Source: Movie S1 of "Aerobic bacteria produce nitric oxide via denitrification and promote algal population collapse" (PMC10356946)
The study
The authors study chemical exchange of inorganic nitrogen compounds between the single-celled marine alga Gephyrocapsa huxleyi and the bacterium Phaeobacter inhibens, including the role of nitric oxide (NO), in laboratory cultures.

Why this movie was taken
It looks at NO in a mixed population of algae; no bacteria were added. One late-exponential algal culture was treated with 100 µM DEANO, a chemical NO donor, for 8 h, then washed three times with seawater. Untreated exponential-phase algae were separately stained with DAF-FM diacetate, which fluoresces (green) upon binding NO inside cells. Stained and DEANO-treated algae were mixed 4:1, kept 30 min in the dark, and mounted on a 1% agarose pad. Single panel: phase contrast (grey) with DAF-FM (green). Images were taken every 3 min for 1 h, with focus adjusted manually each time; the file has 18 frames and no printed clock. Scale bar 5 µm. The caption does not name the condition; it is taken from the text to be the DEANO-treated mixture, not the untreated control.

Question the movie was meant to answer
What happens to the NO signal across the algal cells over time after the DEANO-treated cells are mixed in?

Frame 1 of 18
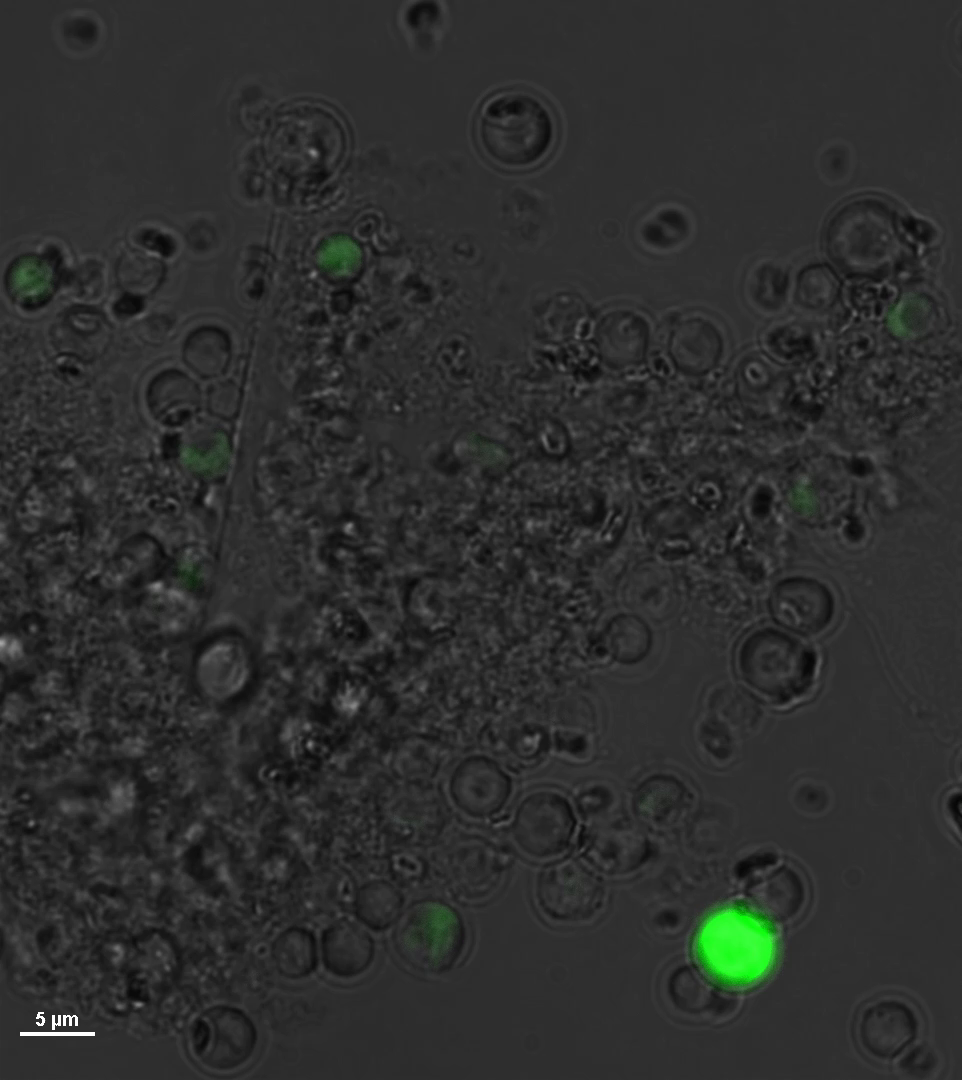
These are cells of the coccolithophore *Gephyrocapsa huxleyi*, single algae about 4–5 µm across, lying among granular material that probably includes shed calcite scales (coccoliths) and cell remains. NO is small and uncharged, so it crosses membranes freely and could carry a signal between neighbours. DAF-FM diacetate enters cells, where esterases trap it, and it becomes fluorescent when oxidised NO products react with it. That reaction is essentially irreversible, so brightness records accumulated NO exposure, weighted by how much dye each cell loaded, and not the NO level at that moment.

About four in five cells should carry dye. The DEANO-treated fifth were not stained and can't be told apart by shape. DEANO decays within minutes to hours, so after 8 h and three washes, any NO they supply would probably be made by the algae themselves. The experiment asks whether that NO raises the signal in stained cells.

The population starts out very uneven. One cell is already saturated with DAF-FM signal, while the two cells touching it are dark. Several others glow faintly, often in only part of the cell, and most show nothing detectable. The bright cell may have made or received much NO during the 30 min in the dark, or be a stressed cell that took up excess dye.

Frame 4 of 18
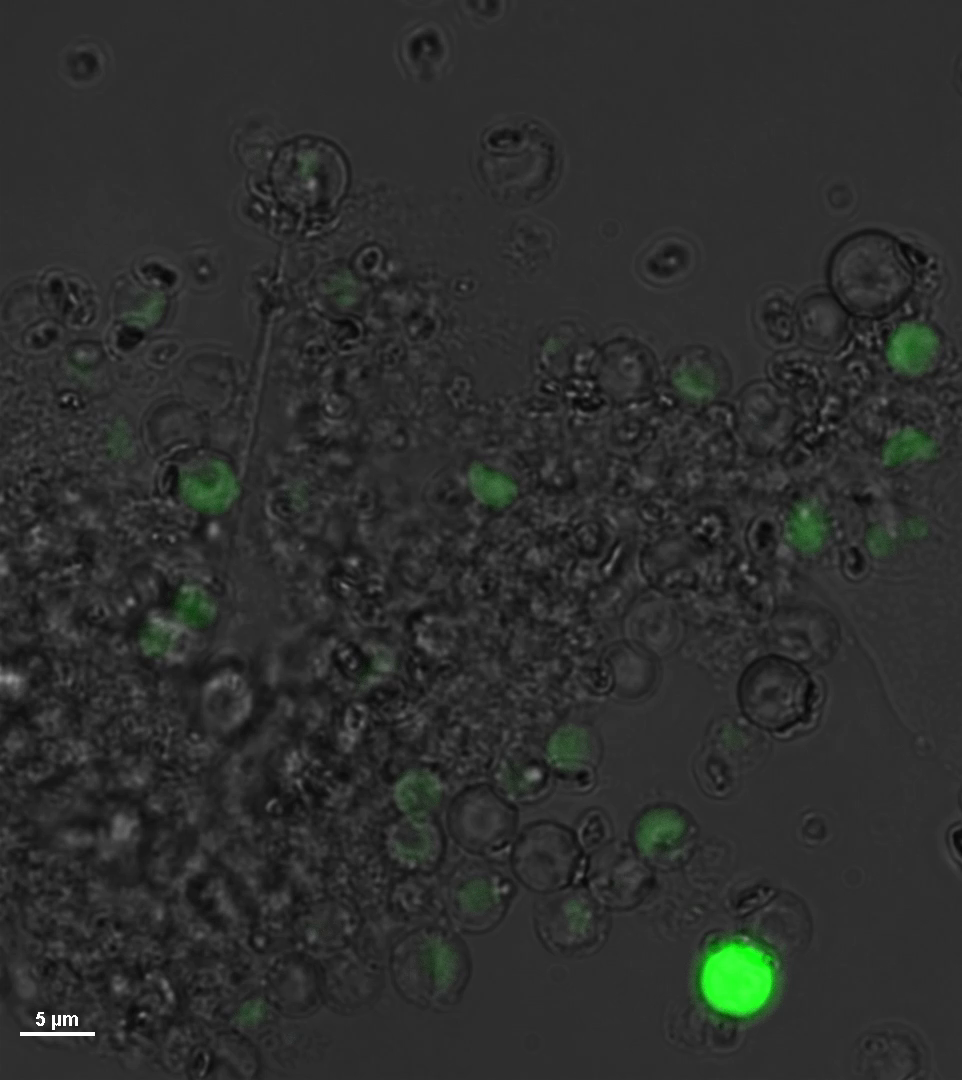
Stained algae across the clump are accumulating DAF-FM signal over about 9 minutes, suggesting continued NO exposure or production. The gain is steady rather than sudden: one alga on the clump's edge near the saturated cell climbs at each step from barely detectable to a clear patch filling part of the cell, and others at the far edges brighten too.

Brightening does not spread outward from the saturated cell. That does not exclude it as a source, because NO should diffuse across this field within seconds; differences between cells then probably reflect dye load, local production or scavenging. Two sharply outlined algae stay dark among glowing neighbours, as expected of unstained, DEANO-treated cells, though stained cells with little NO would look the same.

One of the brightest moderately lit algae goes the other way. Near the clump's upper tip, it loses about four fifths of its signal while its outline stays visible. Because the dye product is essentially irreversible, this does not report falling NO; the cell is probably losing dye, by leakage or export. An alga at the far edge also goes dark, but focus drifted and that loss is less certain. Refocusing likewise sharpened some newly lit cells, so their number overstates the response.

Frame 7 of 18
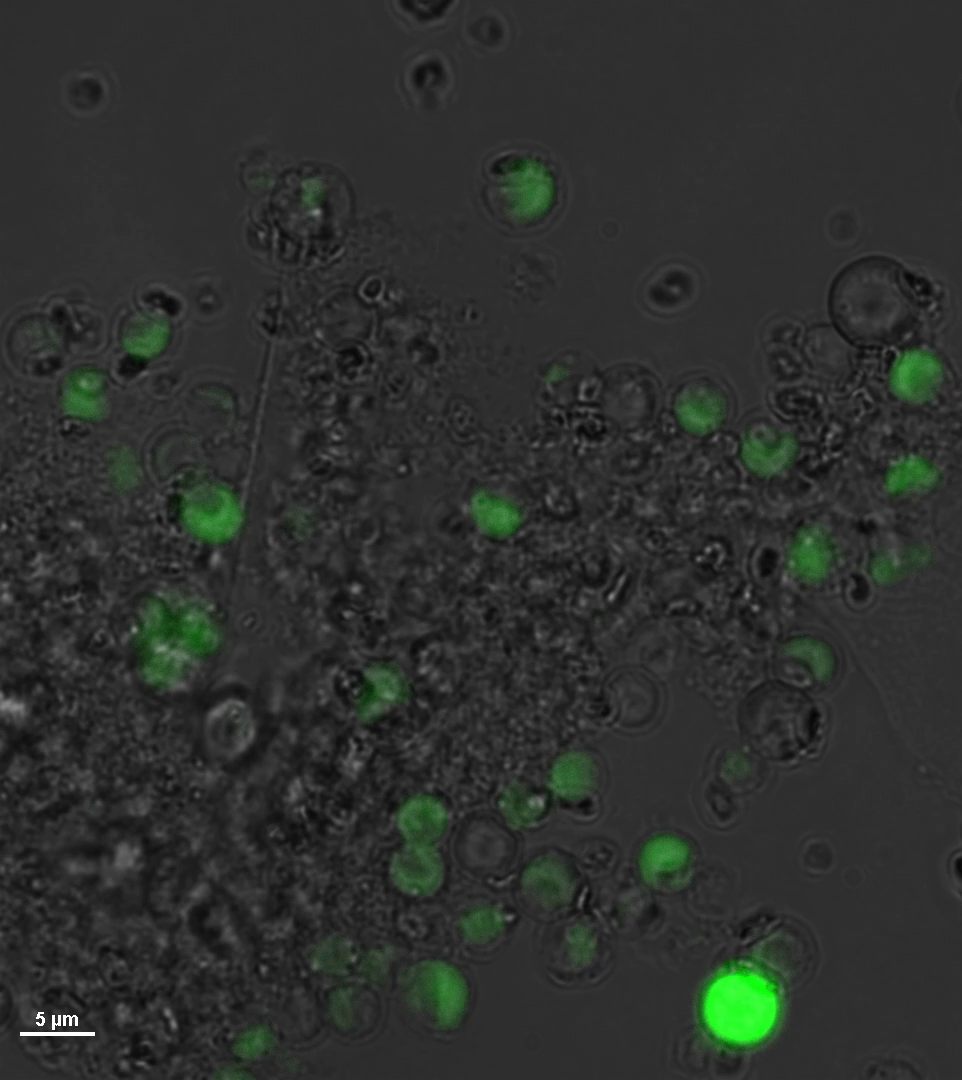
More algae are crossing the DAF-FM detection threshold at different times, while most cells already lit grow brighter, so NO products are probably still accumulating across the population. A solitary alga outside the clump goes from nearly dark to clearly lit within about 6 minutes. Contact with a bright cell is therefore not needed, which fits a freely diffusing signal but equally fits NO made by each cell.

One sharply outlined, dark alga in the lower group also acquires signal late in the interval. It was evidently stained, so darkness alone is weak evidence that a cell is unstained and DEANO-treated. The fading alga at the clump's upper tip makes the same point from the other side: it is now fully dark, even when the focus returns close to its starting position, so it has lost its dye product while others gain. The saturated cell can report no further rise, and the faint signal in the alga touching it may include its glare.

A refocus exaggerates the last 3 minutes, but many gains also build over earlier frames. Repeated illumination could stress the cells or oxidise the dye, so the untreated mixture is the essential comparison.

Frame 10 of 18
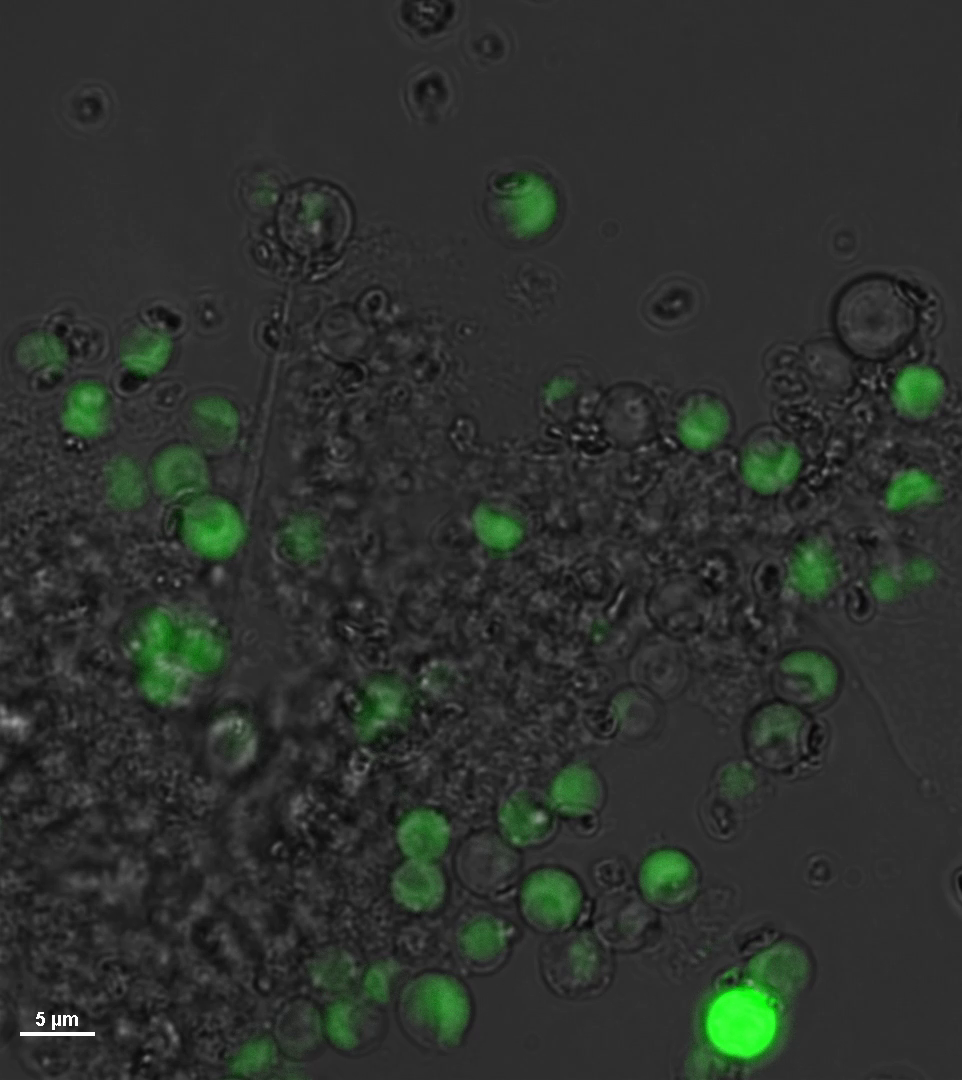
Late-responding algae are now catching up, so the DAF-FM response is spreading to more of the population rather than just deepening in the first responders. In the lower group, one alga climbs from a faint glow to strong signal over about 9 minutes. Two near the upper left of the clump light up from almost nothing, and a coccolith-bearing alga, dark until midway through the interval, gains an internal patch.

The alga touching the saturated cell now glows across its whole body, up to its far edge, so glare alone no longer explains its signal.

Because NO would equalise across this field within seconds, onsets staggered by minutes in scattered cells probably reflect differences in dye load, scavenging or each cell's own NO production. Several algae remain dark beside bright neighbours, either unstained or still below detection. Refocusing midway sharpened some late cells, but the lower-group and upper-left cells were already brightening before it.

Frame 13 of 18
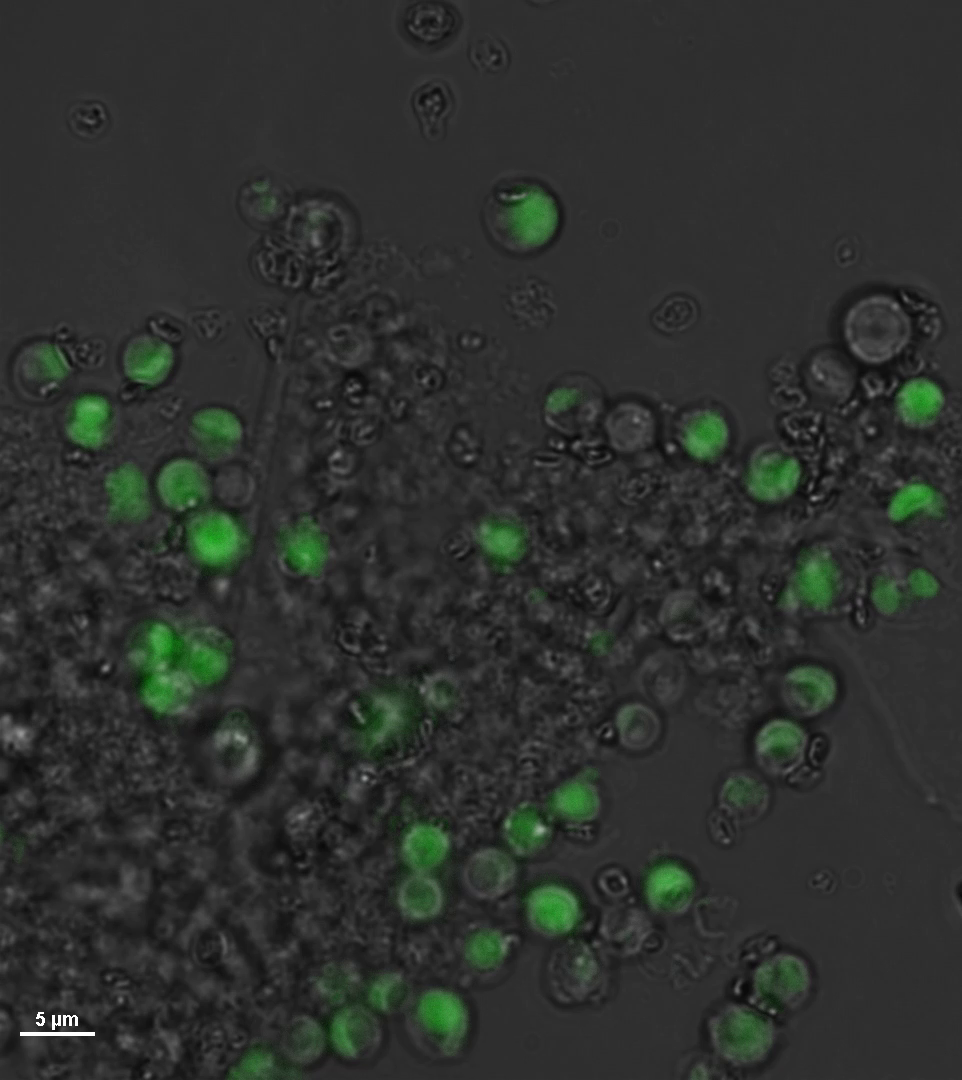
The brightest alga abruptly loses most of its DAF-FM signal, probably because some of its trapped dye escaped. It is still saturated at about 30 minutes and at least fivefold dimmer 3 minutes later, at the level of ordinary lit cells, while its rounded body stays in place. Falling NO would not erase an essentially irreversible dye product, bleaching should be gradual and shared, and other algae show no matching loss. It is the second alga to lose signal, after the one that faded slowly at the clump's upper tip, but here the loss is far quicker. The remaining glow argues for a brief or partial membrane leak rather than a fully open membrane. This fits the earlier idea of a stressed cell, though no rupture is visible. Nearby algae show no burst of signal when it dims, as expected if the released dye is charged and cannot enter them.

The alga touching it keeps its glow, now with distinct internal patches, confirming that this signal is its own.

Elsewhere accumulation continues more slowly: at similar focus, lit algae gain only about 9% over 6 minutes, although the coccolith-bearing alga roughly doubles. The last frame looks dimmer because of a refocus. Several algae remain dark.

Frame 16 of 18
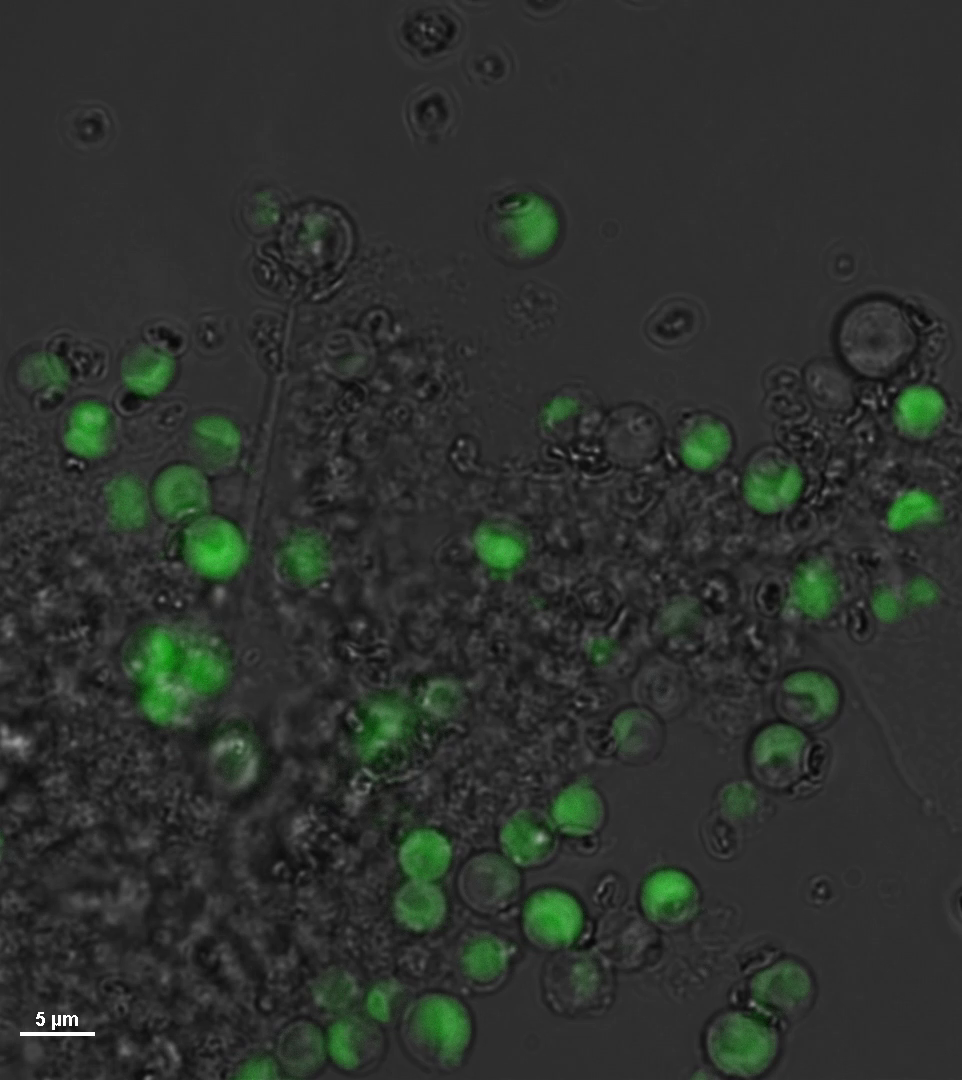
The DAF-FM response is levelling off. Compared with the frame at similar focus 12 minutes earlier, already lit algae are only about 11% brighter, whereas between 18 and 27 minutes they gained roughly 15% in a single 3-minute step. Accumulation has slowed without stopping: an alga inside the clump acquires its first faint signal, and two already dimly lit ones, the large cell beside a touching pair in the lower group and a partly lit cell at the clump's right edge, gain slightly. The fainter member of the pair seems to fill in, but at matched focus it hardly changes and does not catch up with its partner. A slowing rise could mean that NO supply is declining or that the dye in early responders is mostly used up; this probe cannot separate the two.

The formerly saturated alga keeps its round outline and moderate signal, which even rises a little. It has therefore not gone on leaking, so whatever let the dye out was brief, and it may again be accumulating NO products.

A few large, sharply outlined algae at the clump's upper edge remain dark, consistent with unstained, DEANO-treated cells but not proof of it.

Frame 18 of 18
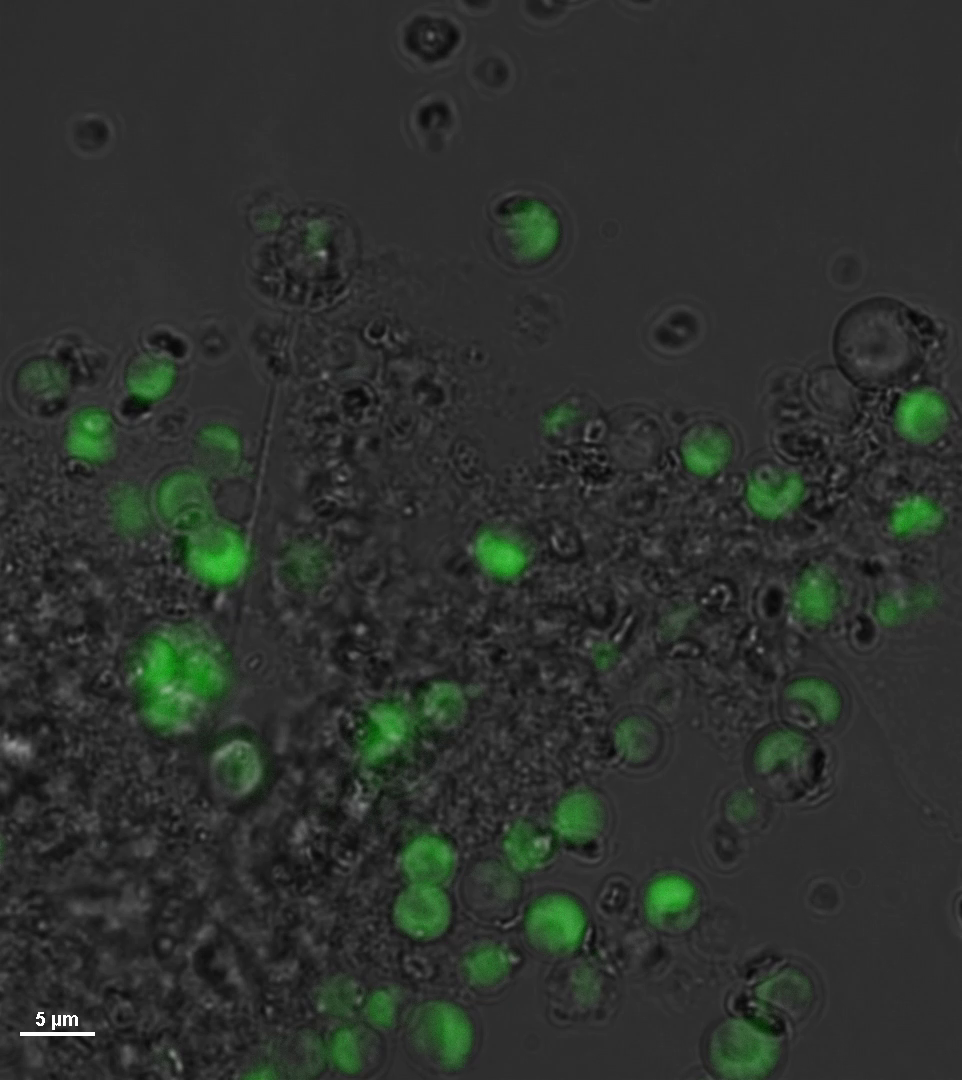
The DAF-FM response has essentially plateaued. Over the first 3 minutes of this interval almost no alga brightens, and most changes in the last frame come with a refocus. The fainter member of the lower-group pair now nearly matches its partner, and the partly lit alga at the clump's right edge glows across more of its body, but neither gain can be separated from the focus shift. Nor does the dimming of an alga deep in the clump show NO loss.

Over about 51 minutes, then, many algae accumulated NO-reacted dye at staggered times: of 48 that could be followed, about 6 were detectably lit at the start and about 42 by 45 minutes. Two algae lost signal instead, one slowly and one abruptly, so the dye is not always retained. A few stayed dark to the end, such as the large one at the upper right edge. This fits NO, or NO production triggered by it, reaching much of the stained population. It does not show that DEANO-treated cells were the source: they carry no marker here, and only the untreated mixture can exclude stress, light effects or endogenous NO production.

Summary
*Gephyrocapsa huxleyi* cells accumulate NO-reacted DAF-FM, an essentially irreversible product, so each stained alga keeps a running record of NO exposure, scaled by its dye load, as long as it retains the dye. At 0 min one alga is saturated, several glow faintly and most are dark. By 18 min many have brightened, including a solitary alga outside the clump, so contact with a lit cell is not required. By 27 min late responders are catching up, among them the neighbour of the saturated alga. NO should cross this field within seconds, so staggered onsets probably reflect dye load, scavenging or each cell's own NO production.

Two algae go the other way. One near the clump's upper tip fades to dark over the first 15 min. The saturated alga drops to an ordinary level between 30 and 33 min without losing its round body, then holds or slightly regains signal. After about 30 min the general rise slows, and from 45 to 51 min it has nearly stopped, either because NO supply falls or dye is used up. Some algae stay dark throughout, as unstained, DEANO-treated cells should, although weakly responding stained cells would look the same.

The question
The movie answers this partly. After mixing, DAF-FM signal rises in many scattered algae (from about 6 to 42 detectably lit among 48 followed) rather than advancing as a front from the brightest one. Frames 1, 7 and 10 show the main increase, and 16 and 18 the near-plateau. Refocusing exaggerates some changes, but gains between frames of similar focus support real accumulation.

This fits NO from DEANO-treated algae reaching stained cells, perhaps triggering their own production. In this species NO donors do raise DAF-FM signal and form its NO product (PMC6461841), but in a fungus stress raised the signal without that product (PMC9357077). The source is not shown: treated cells are unmarked, the first 30 min were not imaged, and light, stress or endogenous NO could contribute. The untreated mixture is needed to attribute the rise to treatment.

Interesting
1. Two algae lose signal: one slowly (frames 1–6), and the saturated one abruptly (between frames 11 and 12), which keeps a moderate glow and its shape. Focus does not explain either. Dye may be exported or leak briefly from stressed cells; the losses are clear, their causes uncertain. A membrane-impermeant death dye imaged at constant exposure would test it.

2. Many algae glow in only part of the cell, with the same sector staying dim for many frames (frames 7–18). Dye may be excluded from a plastid or vacuole, or NO products may form locally. The pattern is fairly certain, its meaning a guess. Chlorophyll autofluorescence and confocal stacks would help.

3. Neighbouring algae differ widely in onset, and a solitary one responds without touching any other. Cells may differ in NO production or scavenging, but unequal loading is equally plausible. A co-loaded reference dye, an NO scavenger and pre-marked DEANO-treated cells would separate these.

